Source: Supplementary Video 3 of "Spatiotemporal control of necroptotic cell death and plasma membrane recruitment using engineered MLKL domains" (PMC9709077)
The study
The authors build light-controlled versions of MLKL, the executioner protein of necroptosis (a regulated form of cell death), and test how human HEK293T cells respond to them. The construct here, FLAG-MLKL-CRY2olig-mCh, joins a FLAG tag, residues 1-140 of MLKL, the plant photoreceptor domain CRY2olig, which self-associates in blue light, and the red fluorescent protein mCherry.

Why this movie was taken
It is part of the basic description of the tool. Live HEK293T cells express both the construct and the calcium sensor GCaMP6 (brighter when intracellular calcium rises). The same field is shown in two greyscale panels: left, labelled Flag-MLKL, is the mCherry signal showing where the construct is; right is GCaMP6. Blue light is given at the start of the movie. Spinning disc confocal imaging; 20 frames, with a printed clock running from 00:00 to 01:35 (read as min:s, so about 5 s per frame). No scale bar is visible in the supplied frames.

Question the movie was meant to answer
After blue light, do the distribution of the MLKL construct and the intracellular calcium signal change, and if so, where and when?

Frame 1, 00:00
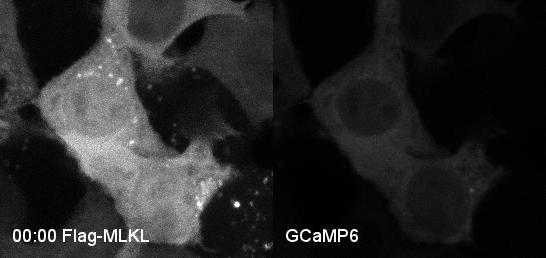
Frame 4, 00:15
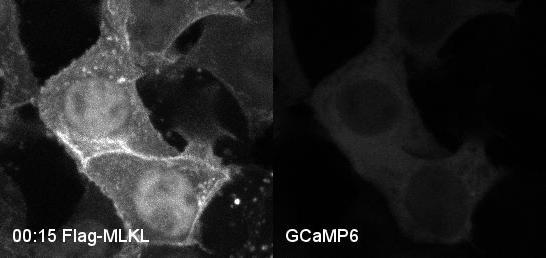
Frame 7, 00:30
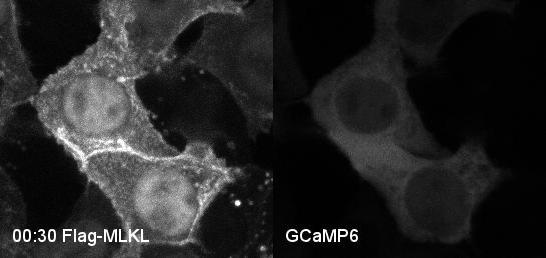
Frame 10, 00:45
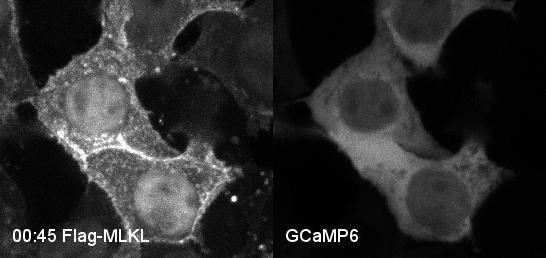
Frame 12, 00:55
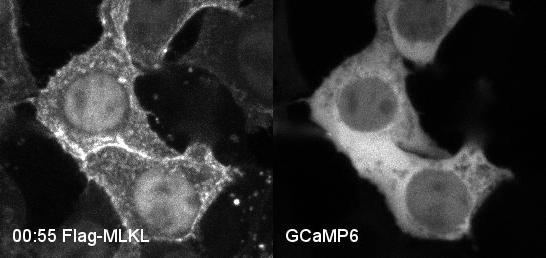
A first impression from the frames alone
The cell with less MLKL construct raises calcium faster and plateaus first. Seen: three cells gain membrane construct by 00:05 and start to recover GCaMP6 signal at about the same time (00:20 to 00:30). The cell above, whose cytoplasmic construct began at about two-thirds of theirs, then jumps at 00:35 to 00:45 and levels off near 01:00. The strong pair keeps climbing until about 01:10. A shared onset with an inverted rate does not fit permeability simply scaling with dose. Inference: membrane density per area, cell volume, calcium clearance, store release or a signal from neighbours (for example ATP) may set the speed. Onset may be timed by light-driven maturation of clusters, and rate by the cell itself. Only part of this cell is in the field, and the sample is three cells.

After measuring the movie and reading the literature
A weaker MLKL cell finished its calcium rise first
In one field of light-triggered dying cells, the one responding cell with less killer protein completed its calcium rise 8-10 seconds before two stronger neighbours, but it also carried less calcium sensor and a still weaker cell barely responded, so this is best read as ordinary cell-to-cell variation.

The cause cannot be tested with this material: nothing varies construct, sensor load and cell shape separately, and no other movie analysed shows calcium in directly activated cells. What can be said concerns one weaker cell against two stronger ones.

The timing difference is real. After light drives the MLKL construct to the membrane, three cells start to brighten together, reaching a tenth of their calcium-sensor rise at about 30 s. The upper cell then reaches half at 41 s and nine tenths at 51 s; the strong pair reach these at 49-50 s and 60-61 s. The half-time ranges never overlap when region, baseline and plateau are varied. Drift and clipping do not explain it, and steady nuclear mCherry makes focus unlikely.

'Faster' needs care. The peak normalised slope is equal in all three; the upper cell enters the steep phase earlier. In raw brightness the pair rise about twice as fast. The upper cell has a third to a half of their sensor signal, so a smaller calcium-binding load could let it finish sooner. That is inference, and the literature is divided.

The upper cell does have less construct, about three quarters in cytosol and a third in the nucleus, and a dimmer rim on the one edge measured (79) than on all four edges of the pair (93-135), though its rim contrast over cytosol is highest. The first reader missed a fourth cell with sensor and still less construct: it shows no clear rise through 85 s, although a late onset at 90-95 s is not excluded. So over four cells the dose relation is not simply inverted.

The source paper supplies the ordinary frame. Expression predicts whether a cell dies but not accurately when, with scatter around an inverse trend in Fig. 2E. In Video 2, 16 of 21 cell pairs die in dose order and 5 reverse it: reversals happen, but dose is the trend, which counts against a general inversion. Fig. S3A shows two touching cells in apyrase, the one with weaker rim bright by 30 s and the other near 60 s; this echoes the finding, argues against ATP, and speaks against a shared onset. Attached cells can still signal in apyrase, so contact is not excluded. Fig. 6F shows wide per-cell calcium amplitude; per-cell timing is not plotted.

I conclude that the observation is confirmed in one field, and that an inverse dependence on dose is not established. Variable timing on top of a dose trend, perhaps helped by unequal sensor load, is the best account.

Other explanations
1. Calcium buffering by GCaMP (about 30% that it explains a substantial part). For: the pair have 2-3 times the sensor signal, equal peak normalised slopes and higher raw slopes; in S3A the late cell also ends brighter. Against: PMC6709205 cites a report of no effect over a 3-fold expression range; sensor concentration here is unknown. Fig. 4C bystanders reach a calcium change of about 12-16 against 6-9 here, so the plateau need not be sensor saturation and plateau brightness is an imperfect measure of sensor amount. Not tested.

2. Higher membrane-to-volume ratio, or more recruited construct per cytosol, in C3 (about 25%). For: highest rim contrast (34 against 7-28). Against: lowest absolute rim on 1 of 1 C3 edges against 4 of 4 edges of the pair, so the refutation the first reader set was not met. Edge tilt is uncontrolled and C3 is cut by the frame.

3. Shape or focus change (about 10%). For: C3's lower edge retracts in frames 8-13, left strip disagrees. Against: nuclear mCherry stays 55-57 during the rise.

4. ATP or contact signal from neighbours (under 10%). Against: the left cell touching C1 shows no clear rise; the calcium rise persists in apyrase (Fig. S3). Left open: apyrase does not block the response of attached bystanders (Fig. 4H, 3 cells), and C3 touches C1.

5. Drift, splicing, saturation: rejected.

6. Onset timed by clusters, rate by the cell: cannot tell. Shared t10 rests on 3 cells; onsets differ in S3A. A 1.56-1.62 stretch about 30 s fits slightly better (rms 0.03) than a 7-8 s lag (0.04-0.05).

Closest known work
Nearest: PMC9709077 (source, opened). Same construct and cells; expression sets fate but does not accurately predict death time; S3A shows two cells with staggered calcium. Left as new: only the measured half-times of three cells, in seconds, with their construct and sensor levels.

PMC7305196 (opened, passages): membrane MLKL sets a threshold and kinetics of necroptosis. Differs: endogenous MLKL in HT29 cells, hours, lysis.

PMC6709205 (opened, passages): GCaMP6s adds calcium buffering, and a cited report of no effect over 3-fold expression. Differs: neurons, brief transients.

PMC11967802 and PMC8438606 (other light-driven MLKL tools; opened by keyword): no calcium kinetics found.

PMC8748731 (optogenetic study of gasdermin D pore dynamics): abstract only, not opened.

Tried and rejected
Drift, repeated frames and saturation as causes: rejected.
Cytosolic regions alone: support only, edges move and one strip disagrees.
Fold change: not used, background-sensitive.
Lag against stretch: not separable at 5 s sampling.
Bleed-through as the source of the left cell's GCaMP: rejected, a right-hand cell of similar mCherry reads 2-3 in green.
Left-edge process and the small blob in the dark gap: both brighten late, but owner and movement are unclear, so not counted.
Videos 2, 6, 7 as calcium replicates: unsuitable.

